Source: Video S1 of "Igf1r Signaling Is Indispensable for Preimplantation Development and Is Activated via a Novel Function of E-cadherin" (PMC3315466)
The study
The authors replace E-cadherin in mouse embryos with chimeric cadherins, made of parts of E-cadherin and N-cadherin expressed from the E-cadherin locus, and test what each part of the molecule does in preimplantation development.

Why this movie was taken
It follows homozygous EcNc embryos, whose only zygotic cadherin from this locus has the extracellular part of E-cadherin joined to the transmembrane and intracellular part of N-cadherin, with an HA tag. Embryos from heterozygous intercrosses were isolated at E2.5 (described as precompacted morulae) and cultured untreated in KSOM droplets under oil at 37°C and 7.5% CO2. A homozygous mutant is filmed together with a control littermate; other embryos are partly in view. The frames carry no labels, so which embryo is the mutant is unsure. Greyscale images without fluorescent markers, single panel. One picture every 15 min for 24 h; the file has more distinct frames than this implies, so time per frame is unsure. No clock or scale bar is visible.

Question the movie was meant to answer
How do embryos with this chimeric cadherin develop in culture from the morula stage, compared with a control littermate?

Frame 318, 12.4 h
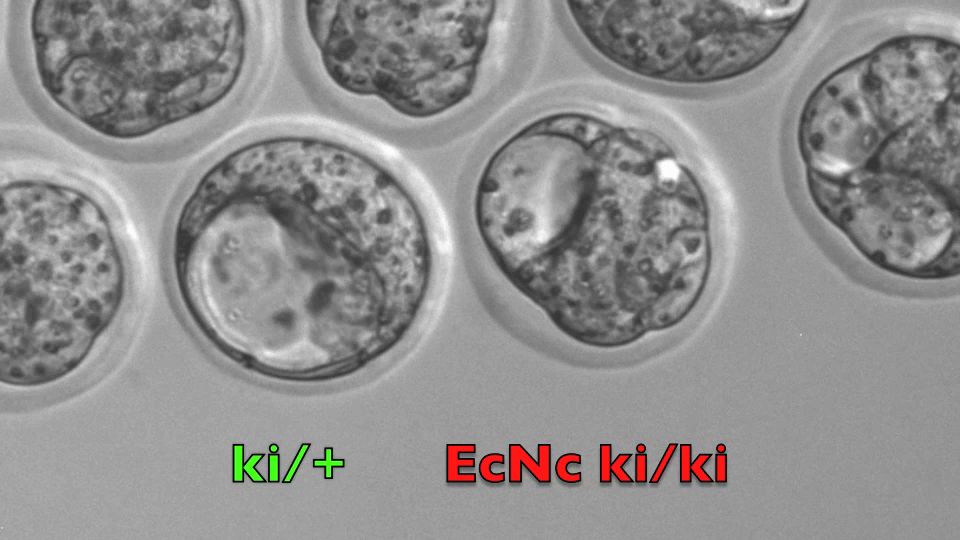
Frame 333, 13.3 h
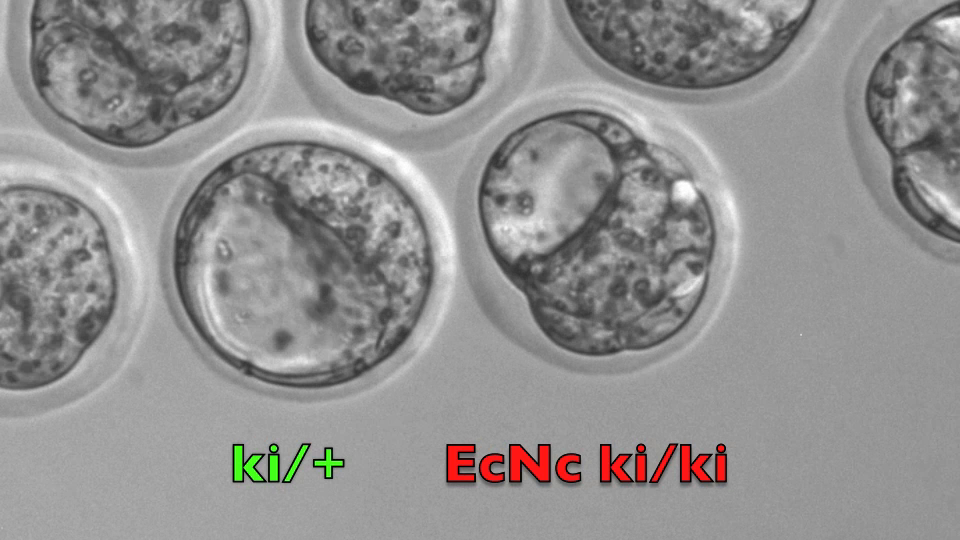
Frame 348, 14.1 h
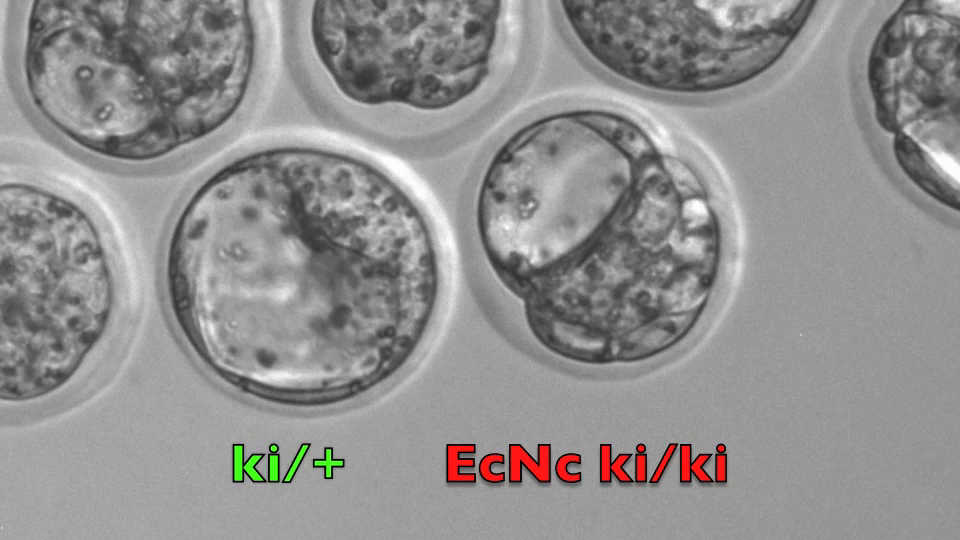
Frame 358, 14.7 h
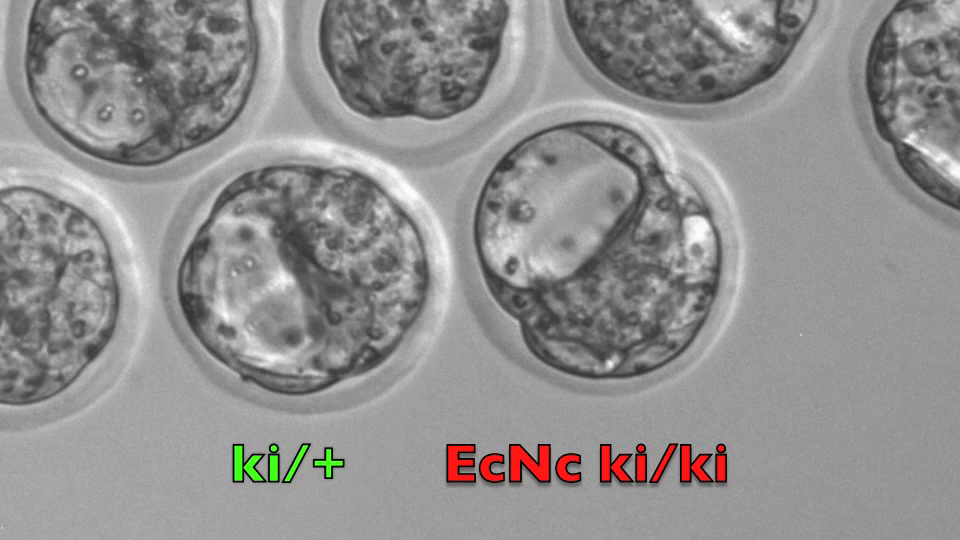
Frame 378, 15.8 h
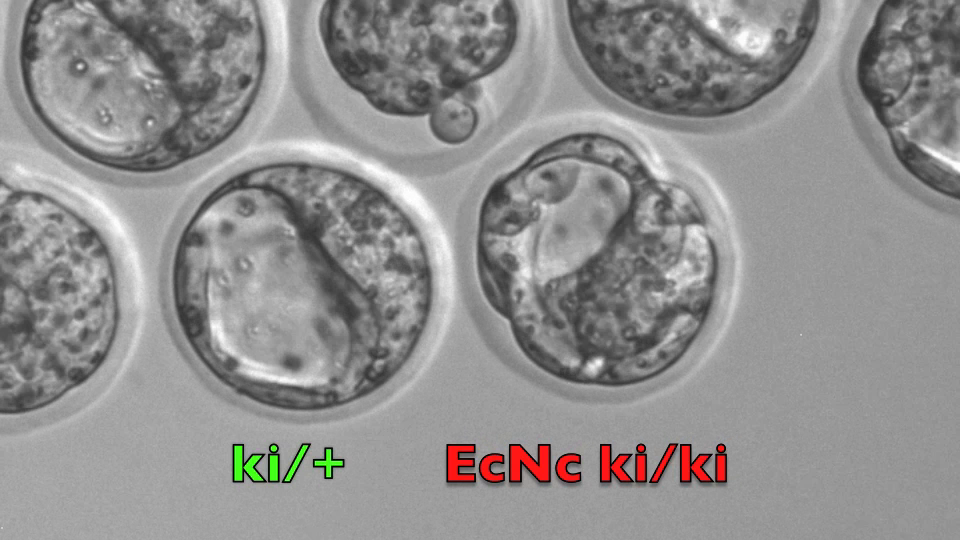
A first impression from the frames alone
The same flank fails repeatedly: refractile pocket, indentation, cleft with dome, then reopened notch. Frames: a highly refractile pocket opens on this flank at 11.7 h and stays separate until 16.0 h. A deep indentation appears on roughly the same flank at 16.9 h, a cleft with a thin-walled dome at 17.8-19.5 h, and a notch with a dome again at 23.7-24.0 h. The notes treat these as separate events. Inference: they may all mark one boundary between cells where the EcNc junction never matures, inherited from an early blastomere contact. A local, remembered defect would mean a different thing from uniformly weak adhesion. The embryo may have rotated, especially across the jump at 16.1 h, so identity of the site is not proved.

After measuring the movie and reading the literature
A lasting surface furrow, beside a separate pocket
In the one mouse embryo with this hybrid cadherin that was filmed, a furrow on one side flattened once and reopened once after the movie's jump, but a bright pocket lay elsewhere and other furrows also lasted, so a single remembered weak contact is not shown.

What is missing comes first: no junction marker was filmed, there is one EcNc embryo, and nothing is proved across the jump at frame 382. Whether any contact is molecularly weak, or descends from an early blastomere contact, is untested.

The first reader proposed that a bright pocket, an indentation, a cleft with a dome and a final notch mark one boundary that never matures. Each structure is real, but they are not all at one site. The pocket moves clockwise from -58 to -5 deg between frames 300 and 370, while surface granules turn by about 43 deg. A fixed flank in the picture is therefore not a fixed place on the embryo. A separate notch lies anticlockwise of the pocket; at frames 350 and 380 both are visible about 40 deg apart with a thin-walled dome between them. This is the reader's own refuting condition.

The notch has better claims. A concavity drifts from about -100 deg at frame 250 to -51 at 325, is seen near -47 at 380 and sits at -45 after the jump. It splits into two around a dome cell, becomes a 24-pixel cleft at 429, flattens to about 4 pixels as the embryo fills, and reopens to 11-13 pixels at 514-519. A granule stays beside it in all 17 images from 439 to 519. So in 1 of 1 embryo, one flattening and one reopening probably share a contact.

Against a uniquely defective place, the 90 to 120 deg bin is also furrowed in 93% of post-jump images, and no control bin exceeds 32%. For it, the upper-right furrow is the deepest. Depth does not simply follow size: the last reopening came at an unchanged radius of 143 pixels, after shrinkage from 149 had failed to deepen it. In Video S4, an N-cad ki/ki embryo with iloprost, furrows come in bursts with collapse; 11 of 26 sampled furrowed images have the deepest furrow near the left side, which may be a recurring sector or an edge effect. The other three movies were viewed but not measured.

The control's radius leaps from 126 to 139 pixels at the jump, and Fig 2A labels similar images four steps apart as 16 h and 20 h, so about three hours may be missing.

The paper already reports a fragile, pulsing EcNc trophectoderm from this video, and Fig 2A shows the pocket and cleft unmarked. Figs 4E, 5C, S1 and S2 were not opened. What is added is small: the pocket is separate, and one notch probably reopened once at the same contact.

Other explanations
1) One remembered contact failing four times (first reader): about 5%. Against: pocket and notch together about 40 deg apart with a dome between; two notches at 399-424. For: concavity track from about frame 250 and similar angle either side of the jump (-47 by eye, -45).
2) Weaker version, one notch that is a specifically weak junction, without the pocket: about 25%. For: granule 439-519; greatest depth; reopening at unchanged radius; possible recurring sector in S4. Against: other lasting furrows; no junction marker; the jump.
3) New contacts each time in a similar position: about 5%. Unlikely for cleft versus final notch because the granule stays; not excluded before 439 or across the jump.
4) Focus, rotation or contour artefact: about 5%. Explains the apparent fixed flank of the pocket and the automatic depths at 330-380; not the clefts, visible by eye over successive images.

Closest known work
Nearest paper opened: PMC3315466 (the source; passages, not the full text): same embryo, fragile pulsing EcNc trophectoderm. What is left as new: one furrow probably reopens at the same contact once, in 1 embryo, and the pocket is not at it.
PMC8096435 (opened by keyword only): myosin mutants; discusses fluid accumulation; no recurrent cleft site in passages returned.
PMC10656516 (abstract only): pressurised fluid opens small lumens at contacts; vesicles, not mutant embryos.
PMC5572699 (abstract only): AmotL2/E-cadherin and hatching; no recurring site in the abstract.
PMC13641924 (abstract only): TEAD4 and trophectoderm integrity; different gene.
Six searches showed no paper on one interface reopening repeatedly; titles and abstracts only.

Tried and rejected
First contour script gave no output; rewritten. Contour depth at 330-380 rejected. Rotation across frame 382 rejected (correlation 0.21). Backward granule track 439 to 384 rejected. A simple rule that furrow depth follows embryo size, claimed in my first draft, is withdrawn: it fails at 494-514 and between 404 and 434. The draft statement that S4 shows no recurring site is withdrawn (11 of 26 sampled furrowed images near 180 deg, untested for edge effects). Six searches found no match.

